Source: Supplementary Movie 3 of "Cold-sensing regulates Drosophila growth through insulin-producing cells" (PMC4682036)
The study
The authors ask how rearing temperature affects body size in Drosophila, and test which neurons and hormone-producing cells might be involved. 11216-Gal4 is a driver line found in a screen; it labels several pairs of neurons at the anterior tip of the larval head.

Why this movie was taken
It tests these neurons during a temperature change. An early third-instar larva (11216-Gal4/+; UAS-GCAMP6.0/+) expresses the calcium sensor GCaMP6.0 in the labelled cells (grey, brighter when calcium rises). The posterior half of the larva was removed and the rest held under a coverslip. The single panel shows clusters of neuronal cell bodies in the rostral tip. The bath is cooled from about 25 °C to 18 °C (the text says 20 °C) and then rewarmed; the number at top left is the temperature in °C. Fluorescence microscope, x20 objective; the methods give 2.56 frames per second. No time stamp or scale bar is visible in the first and last frames.

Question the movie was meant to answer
Does calcium in the labelled neurons change as the temperature is changed, and if so, in which cells and when?

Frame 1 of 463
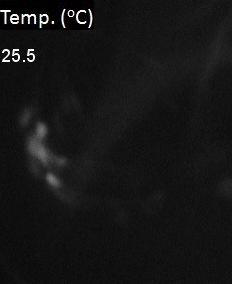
The labelled cells are neurons at the rostral tip of an early third-instar larva, probably sensory neurons of the head ganglia that serve the dorsal and terminal organs. Other work on Drosophila larvae has found cool-activated neurons in these ganglia: cooling opens cation conductances, the cell depolarises, and calcium enters through voltage-gated channels. GCaMP in the cytoplasm binds that calcium and brightens, so it reports activity indirectly and with a lag. Removing the posterior body leaves the head tissue in place while the bath is cooled and rewarmed. The test is whether particular labelled neurons respond to cold, and whether they signal the change itself, with a brief burst, or the low temperature for as long as it lasts.

At 25.5 °C the neurons are at their warm starting point. A curved cluster of cell bodies glows modestly: one compact soma stands apart and is among the brightest, several others blur together beside it, and a fainter one lies at the far end. These differences could reflect resting calcium, but equally sensor expression or depth of focus, so each cell must be judged against its own baseline. A single frame cannot show whether any neuron is already firing, and cells with low resting calcium may still be hidden.

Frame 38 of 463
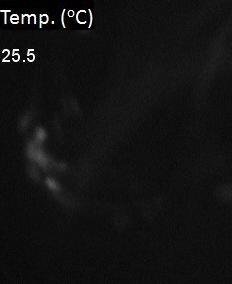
The labelled neurons stay at a quiet warm baseline: with the bath steady at 25.5 °C, no soma brightens convincingly on its own, and the isolated bright cell and its blurred neighbours keep roughly the same rank order. Whatever calcium each cell holds at rest is therefore being kept roughly level, with entry and leak probably balanced by pumping out of the cytoplasm and into the ER. The cells do not show large, slow calcium swings in the absence of a temperature change, although low-rate firing could go unseen by this sensor.

The whole field, background tissue included, flickers repeatedly in steps of about 10–20%, and this interval ends in one of the dim states. Such steps are illumination or video encoding rather than calcium. Beneath them the cluster loses perhaps a tenth, which slow bleaching or drift could explain. This stretch serves as the control: a later rise confined to certain cells during cooling would stand out against a flat or slightly sinking baseline.

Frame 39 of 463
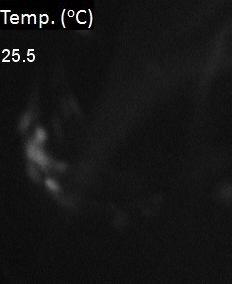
The labelled neurons are still at their warm baseline, with no convincing calcium response at a steady 25.5 °C. The whole cluster looks slightly brighter than about 0.4 s earlier, but the isolated soma, its merged neighbours and the faint outlying cells all rise together and keep their rank order. A cell-specific calcium entry should lift some somata more than others. A synchronous rise in every neuron cannot be strictly excluded, but the unlabelled tissue brightens in the same step, so a flicker in illumination or video encoding is far more likely.

The rebound is the reverse of the dimming one frame before, as expected if the field simply switches between two display states. Small cluster-wide steps therefore belong to the noise, and a cold response would have to be larger, sustained over several frames, or confined to particular neurons.

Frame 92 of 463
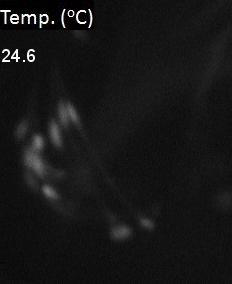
A subset of the labelled neurons has responded to cooling: calcium rises in cells that were almost dark at 25.5 °C. Three elongated somata beside the curved cluster and two farther away begin to brighten 2–4 s before the reading first drops, are clearly brighter by 25.0 °C, and peak near 24.8 °C. The elongated cells lead the distant ones by roughly 1 s. Less than 1 °C is enough, suggesting high sensitivity, with cold probably depolarising these cells and opening voltage-gated calcium channels. Because the rise precedes the readout, which updates only every 4–10 s here, the tissue was probably already cooling. Thin processes also become visible.

The curved cluster and isolated soma show no comparable rise, so this is neither the earlier flicker nor a general effect of cold on GCaMP. The tissue shifts, and focus may contribute, but two separated groups brightening together favours calcium. They may be left and right sets of dorsal organ cool cells, described as three per side (PMC4851551).

The signal persists for about 10 s while the reading slows to 24.6 °C, implying continued calcium entry, although the elongated somata already slip slightly from their peak. Because the bath has not fully settled, signalling of rate versus absolute temperature remains unresolved.

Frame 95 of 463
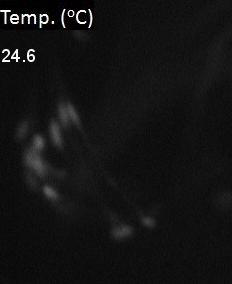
The cool-responsive neurons are still holding raised calcium about 1.2 s later, with the bath at 24.6 °C. The three elongated somata and the two distant ones remain clearly visible, though they were faint or almost dark at 25.5 °C. All of them look slightly dimmer, but the isolated soma and curved cluster, which showed no comparable response to cooling, dim along with them. Calcium being cleared from the responding cells, as in adaptation, should lower those cells alone, so the shared drop fits the illumination or encoding flicker seen at baseline.

Calcium entry therefore probably still roughly matches extrusion in the responders. This interval is too short to separate a maintained response to the lower temperature from a slowly fading response to the cooling step, particularly since GCaMP itself takes time to release calcium and dim.

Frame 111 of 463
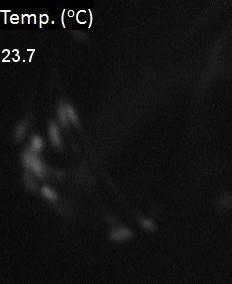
The cool-responsive neurons keep their calcium raised but add no second rise as the bath reading falls from 24.6 to 23.7 °C, and they are probably beginning to adapt. For the roughly 4 s after that drop they stay well above their nearly dark warm state. Compared at the same display brightness, though, the three elongated somata are now about a fifth below their level at the early 24.8 °C peak and the distant pair 10–20% below, while the isolated soma has kept its level. The thin process near the distant pair also becomes harder to see, and tissue drift may account for part of the change.

Calcium in these cells is therefore not climbing in proportion to cold. Adaptation of the cold-gated current or calcium channels, with continued pumping, would explain it; in other work, larval cool cells respond more strongly to faster cooling (PMC10641456). Alternatively, the readout updates in jumps, so the tissue may have cooled gradually and the neurons seen no sharp step. The curved cluster shows no abrupt switch-on, although its cell nearest the elongated somata has gained modestly since cooling began, through a weak response, drift or stray light.

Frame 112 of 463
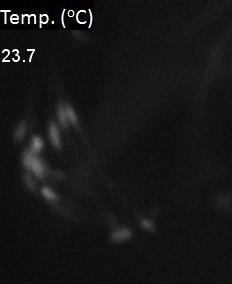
The cool-responsive neurons hold their raised calcium at 23.7 °C, with no new cell-specific response over this 0.4 s. The three elongated somata and the distant pair look slightly brighter and crisper, but the isolated soma and the curved cluster, which have not switched on with cold, sharpen just as much. Fresh calcium entry driven by cold should favour the responders, so this shared step matches the earlier flicker or video-encoding refresh.

Fine processes are visible again, including a faint strand running between the elongated somata and the distant pair and another trailing from the isolated soma. They are probably dendrites or axons, but their course is too faint to assign to particular cells. Their return within one frame shows that the fading of the process near the distant pair was not a loss of calcium. The slow decline of the elongated somata is a separate matter, because it appears between frames of equal display brightness, so partial adaptation beneath a maintained response still fits best.

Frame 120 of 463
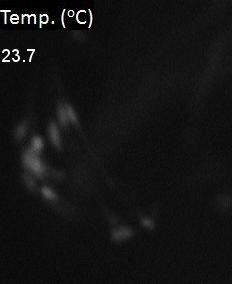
The cool-responsive neurons still hold raised calcium after about 3 s more at a reading of 23.7 °C, and no further cell joins them. The three elongated somata and the distant pair remain well above their warm state, so calcium entry probably still comes close to matching extrusion.

All five responders end somewhat dimmer, and the strand between the two groups fades. However, the isolated soma and the curved cluster, which have shown no cold response, dim over the same few frames, so the change again fits the recurring shared flicker. A small loss of calcium through adaptation could be hidden beneath it, but these frames do not separate the two.

Calcium in the responders has now outlasted the last displayed temperature drop by several seconds, which argues against a very brief burst. It does not establish a response to absolute temperature, because the bath may still be cooling between updates of the readout and GCaMP prolongs the signal.

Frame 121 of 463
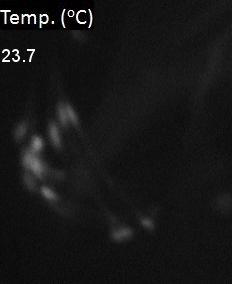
The cool-responsive neurons keep their raised calcium at a reading of 23.7 °C, with no new response specific to them in this 0.4 s step. The three elongated somata and the distant pair look slightly brighter, but the isolated soma and the curved cluster, which have shown no cold response, brighten at least as much. Cold-driven calcium entry should favour the responders, so this is again the shared flicker or encoding refresh.

The fine strand between the two responding groups also returns, so its fading in the last note was not a loss of calcium from that process. Because the dimming of the somata reverses in one frame too, it gives no support for adaptation over those 3 s. Calcium entry and removal in the responders probably remain close to balance, although a slow decline smaller than the flicker could still be hidden.

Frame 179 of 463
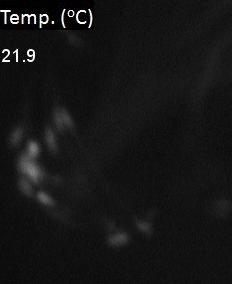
The elongated cool-responsive neurons lose calcium although the bath is getting colder. Over about 23 s the reading falls overall from 23.7 to 21.9 °C, with a return to 23.7 °C of about 3 s that may be a readout irregularity. The three elongated somata fade by about a third but stay above their nearly dark warm state. The distant pair holds better, losing about a tenth in the broader soma and a sixth in the smaller. The curved cluster keeps its brightness, so the elongated cells' decline, unlike the earlier flicker, is specific to them.

Calcium in these cells therefore does not track absolute cold. Adaptation is a likely cause: the cold-gated current or calcium channels may be desensitising while pumps continue to extrude calcium. Cooling also slows, with only 0.3 °C of the fall in the last 11 s or so, which would weaken the drive to a rate-sensitive cell. The isolated soma dims by about an eighth as the tissue drifts, so focus or bleaching explains only part of the loss. The distant cells may adapt less.

One low cell of the curved cluster behaves oppositely: it has roughly doubled since early cooling and is still brightening slowly. It may be a weak, slow cold responder, or a cell drifting into focus.

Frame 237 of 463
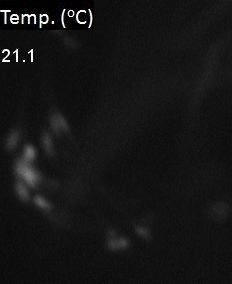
The elongated cool-responsive neurons keep losing calcium as the bath cools by another 0.8 °C over about 23 s. Their three somata fade by a further fifth, and neither the fall to 21.4 °C nor that to 21.1 °C evokes a new rise. The broader distant soma barely changes and the smaller one loses about an eighth. All five remain above their nearly dark warm state, so some calcium entry probably persists.

Cooling is now less than half as fast as in the previous interval, so a rate-sensitive cell would receive weaker drive, and adaptation would have the same effect. These frames cannot separate the two, but both fit the elongated cells better than a signal that grows with absolute cold. The isolated soma dims by about a tenth and the main body of the cluster not at all, so the loss remains largely cell-specific.

The low cell of the curved cluster gains about 40% while its bright neighbours stay level. A slow response that grows with cold would explain this, and so would a focus change as the tissue drifts; its rise is much slower than the responders' switch-on.

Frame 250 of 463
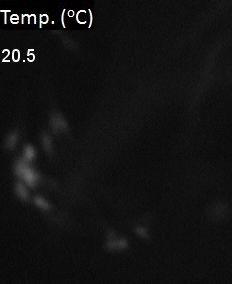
The cool-responsive neurons keep a reduced but still raised calcium level, with no new response over this 5 s. While the reading stays at 21.1 °C for most of the interval, the three elongated somata and the distant pair change little, so calcium entry and extrusion probably remain close to balance after the earlier decline.

All five look dimmer once the reading reaches 20.5 °C, but the curved cluster and the surrounding tissue darken in the same late step. Calcium loss through adaptation should spare the curved cluster, so shared flicker explains this better than cold switching the responders off.

The 0.6 °C drop appears less than 1 s before the end, too soon to rule out a delayed rise given GCaMP's lag and the jumpy readout. If the bath had been cooling gradually between updates, though, that cooling raised no visible calcium, in contrast to the strong response to the first degree.

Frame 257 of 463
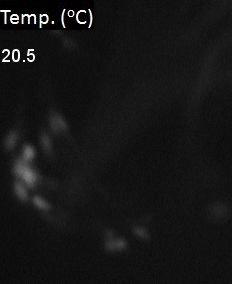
The cool-responsive neurons hold their reduced but raised calcium over these 2.7 s at a reading of 20.5 °C, and no second response follows the 0.6 °C drop. The three elongated somata and the distant pair end about as bright as they began, and small ups and downs between frames are shared with the curved cluster. The dimming seen as the reading reached 20.5 °C also recovers across all the cells almost at once, confirming that it was not calcium loss.

The last note left room for a delayed rise. That is now less likely, because GCaMP6 normally reports calcium entry well within this time, although slow cooling of the tissue itself could still postpone a response. The neurons therefore seem much less responsive to this step than to the first degree of cooling, probably because the cold-gated current has adapted or the true cooling rate is low. Calcium entry and extrusion remain close to balance.

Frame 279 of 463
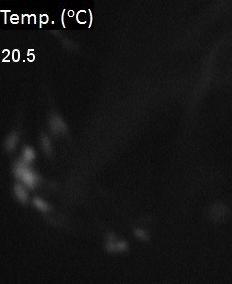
The cool-responsive neurons hold their reduced but raised calcium through another 8.6 s or so at a reading of 20.5 °C, with no delayed second rise. The three elongated somata end a little fainter and the distant pair about level. At the same display brightness the elongated cells have lost about an eighth, against a twelfth or less in the curved cluster and isolated soma, so at most a small further loss is specific to them. The low cluster cell, now clearly brighter than in the warm, stops gaining.

The persistence now adds information. Almost 90 s have passed since the responders lit up, far longer than GCaMP6 usually takes to dim once calcium falls, so sensor lag cannot explain the remaining signal. Some calcium entry probably continues, either as a small sustained response to cold beneath the adapted one or because the tissue is still cooling slowly under a coarse readout. Elsewhere, larval cool cells held at a constant cool temperature for a minute barely lost their response (PMC8055001). Rewarming should help test this: a prompt fall in these cells would show that the residual calcium depends on temperature.

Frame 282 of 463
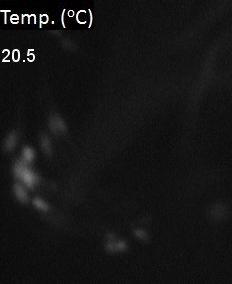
The cool-responsive neurons do not visibly change over these 1.2 s at a reading of 20.5 °C. The three elongated somata and the distant pair keep their reduced but raised calcium, and no other cell joins them. All the labelled cells, including the curved cluster that showed no cold response, dim slightly for two frames and largely recover together. This is the shared flicker again, not calcium leaving and re-entering particular neurons.

So short an interval adds little except that the plateau continues: calcium entry in the responders probably still roughly matches removal by pumps, with no sign of a fresh burst or an abrupt shut-off. It cannot distinguish a small sustained cold response from one maintained by slow, undisplayed cooling.

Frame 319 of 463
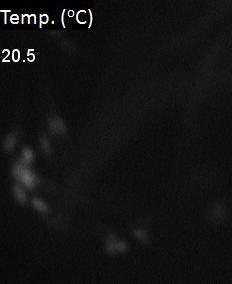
The elongated cool-responsive neurons dip and then recover while the bath reading stays fixed at 20.5 °C. Over about the first 7 s of this 14 s interval the three elongated somata lose roughly a quarter to a third of their residual signal, beyond the shared drop in display brightness, and by the end they have regained much of it. The distant pair stays level throughout, and the curved cluster and isolated soma only sink slowly by up to a tenth, so flicker, bleaching or a general defocus does not explain a loss that reverses in one group. A small bath fluctuation below the coarse readout could do it: slight warming would reduce calcium entry in sensitive cells and renewed cooling would restore it. Local movement of that group alone is not excluded.

The reading has now been flat for roughly 27 s, the longest pause in displayed cooling since the response began. A purely rate-sensitive cell should fall back toward its nearly dark warm state if cooling has truly stopped, and none of the five has. That modestly favours a sustained component, strongest in the distant cells, probably a residual cold-gated current feeding calcium entry beneath the adapted response. Slow calcium clearance in the cold remains possible.

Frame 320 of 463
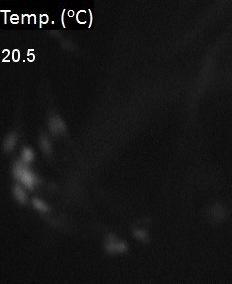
The cool-responsive neurons do not visibly change their calcium in this 0.4 s step, with the bath still reading 20.5 °C. The three elongated somata and the distant pair look brighter and crisper, but the curved cluster, which did not switch on with cold, brightens by the same proportion and so does the background tissue. Renewed cold-driven calcium entry should favour the five responders, so this is again the shared flicker or encoding refresh.

The step restores the brighter display state and adds nothing to the recovery of the elongated somata seen just before it. Relative to about 15 s ago in the same state, the responders are back near their earlier level while the curved cluster and isolated soma remain slightly lower, so a slow bleaching or drift is still needed for those cells. The step is too short to show whether cold itself sustains calcium entry in the responders.

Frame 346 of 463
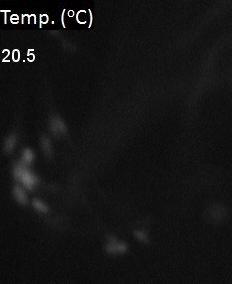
The cool-responsive neurons hold their reduced but raised calcium for another 10 s or so, with the bath still reading 20.5 °C. The three elongated somata and the distant pair end close to where they began, while the curved cluster, which showed no cold response, ends slightly dimmer. No responder bursts or switches off, and no new cell joins.

The reading has now been flat for about 38 s, which strengthens the case for a small sustained component beneath the adapted response. Calcium left over from the first burst should normally have been pumped out by now, so some entry probably continues, perhaps through a cold-gated current that has only partly desensitised. Two alternatives remain: the tissue may still be cooling slightly beneath a coarse readout, or early tissue drift may have brought these cells into better focus, making their residual signal look larger than it is. Rewarming, not yet displayed, should help separate these.

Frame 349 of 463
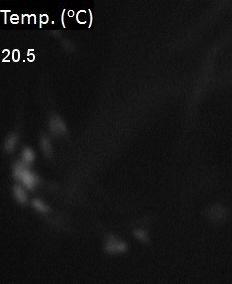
The cool-responsive neurons do not visibly change their calcium over these 1.2 s, with the bath still reading 20.5 °C. The three elongated somata and the distant pair fade slightly for two frames and then largely recover. The curved cluster, which showed no cold response, does the same, so this is the shared flicker rather than calcium leaving and re-entering the responders. No further cell joins them.

The reduced but raised calcium therefore persists about 39 s into the flat reading, and entry probably still comes close to matching extrusion. So short a step adds almost nothing to the case for a small sustained cold response. Slow cooling hidden by the coarse readout, or better focus on these cells since the warm baseline, could still account for part of the residual signal. The displayed temperature has not yet begun to rise, so the rewarming test is still to come.

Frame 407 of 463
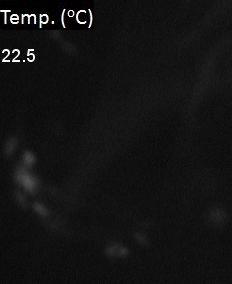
The elongated cool-responsive neurons switch off as rewarming begins. All three fade together: they are clearly dimmer about 3 s in, at half their signal by 4–5 s, and almost gone by 10 s, when the reading first rises to 21.1 °C. Most of the fall precedes that displayed change, so the tissue was probably warming before the coarse readout updated. The curved cluster and distant pair still keep most of their brightness at that point, making flicker or defocus an inadequate explanation.

Warming probably closes the cold-gated conductance, stopping calcium entry while pumps clear the cytoplasm. These cells are nearly dark at 21.1 °C yet were bright while cooling through 24.8 °C, so direction of change matters, not cold alone.

Other cells follow later. The distant pair fades over the rest of the interval, by over a third in the broader soma and half in the smaller, up to 22.5 °C. The low cluster cell, which had brightened gradually in the cold, loses about two thirds, so it was probably a slow cold responder. The rest of the curved cluster and the isolated soma also dim by about a third without losing sharpness, while the most distant diffuse cell stays level. Defocus or dimmer illumination fits this poorly; part of their resting calcium may fall with warming too.

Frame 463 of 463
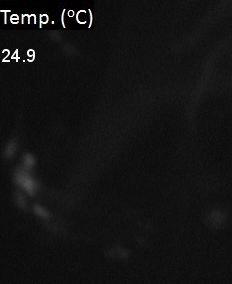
The distant cool-responsive neurons complete most of their switch-off as rewarming continues from 22.5 to 24.9 °C over about 22 s. Of the two somata still fading beyond the end of the curved cluster, the smaller is almost lost during the 24.0 °C reading, while the broader dims steadily and keeps a weak signal, about twice its warm starting level. The curved cluster and the most distant diffuse cell change little, so shared flicker is not enough, though slight drift may add to the loss. Warming is probably shutting the remaining cold-gated entry while pumps clear calcium; the differing speeds could reflect different channel sensitivity, calcium load or clearance.

The low cluster cell has little left to lose. It sits near its warm starting level and recovers slightly, as does the faint cell at the other end of the cluster; these gains are small and may be drift.

No cell switches on with warming. The fast response is therefore largely reversible and confined to a subset: strong at early cooling, partly adapted but maintained in the cold, and lost on rewarming. A single sweep cannot fully separate rate from absolute temperature.

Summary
The labelled neurons include a subset that behaves as cool sensors. Their GCaMP signal reports calcium entry, probably through cold-driven depolarisation, balanced against pumping. Times assume 2.56 frames per second. During the first 15 s at 25.5 °C these cells are almost dark. By about 25 s, less than 1 °C of cooling has raised calcium in three elongated somata beside the curved cluster and, about 1 s later, in a distant group beyond it. The curved cluster and isolated soma show no comparable rise. From about 27 s the elongated somata fade although the bath keeps cooling, to roughly 30% of their peak by the flat 20.5 °C reading, probably through adaptation or slower cooling; the distant group keeps about half to three quarters. During that flat reading the elongated somata dip and recover (about 110–125 s) while the distant group stays level. With rewarming all three elongated somata switch off together, half by about 141 s and nearly all by 147 s; the distant group is at half only near 156 s. One low cluster cell rises slowly, about threefold through cooling, and falls back by about 160 s. At 180 s and 24.9 °C, among the cool-responsive cells only the broader distant soma clearly stays above its warm level.

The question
Calcium does change with temperature, in a subset of the labelled neurons. It rises in the elongated and distant somata during early cooling (dark in frames 1–39, raised by 67 and 92), remains lower but present in the cold (237, 346), and is largely lost on rewarming (407, 463). The curved cluster and isolated soma are useful controls for the early rise and for flicker, but not perfect ones: both lose about a third of their signal on rewarming, without losing sharpness. The movie answers clearly that some cells respond reversibly, and roughly when. It answers only partly which cells, because identities are not marked and the tissue drifts. It cannot fully separate cooling rate from absolute temperature: there is one sweep, with a readout updated only about every 10 s. The lowest reading is 20.5 °C, close to the text's 20 °C.

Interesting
1. The elongated responders are bright at 24.8 °C during cooling but dark from 21.1 °C up during rewarming, with a partial plateau between. They could encode cooling plus a small sustained cold signal. Their dip and recovery at a flat reading may reflect bath fluctuations too small to be displayed. I am fairly confident of the asymmetry and the fading, less so of the dip's cause. In other work larval cool cells held their response for a minute at constant cool temperature (PMC8055001). Cooling steps with long holds, at several rates, with a fast thermometer at the tissue and a calcium-insensitive reference dye, would test it.

2. The distant group adapts less and loses calcium about 15 s later than the elongated somata. It could differ in channel sensitivity, calcium load or local temperature. The broader distant soma looks two-lobed in frames 237 and 346, so this may be a second set of three, matching the three dorsal organ cool cells per side (PMC4851551), among which types with distinct calcium dynamics are known (PMC11459462). Confidence is high for timing, low for cell number. Confocal imaging with a nuclear marker, and cold-receptor mutants, would help.

3. The low cluster cell follows temperature more than its rate of change: it brightens slowly through cooling, stays high at 20.5 °C and dims on rewarming, although tissue drift does not reverse. It may be a slow, tonic cold responder; temperature-linked focus is not excluded, so confidence is moderate. In the study's warming movie with the same driver, several clustered cells dim between 25 and 30 °C while a nearby trio stays level, which suggests that other labelled neurons also lose calcium with warmth. Volumetric imaging over repeated sweeps would decide.

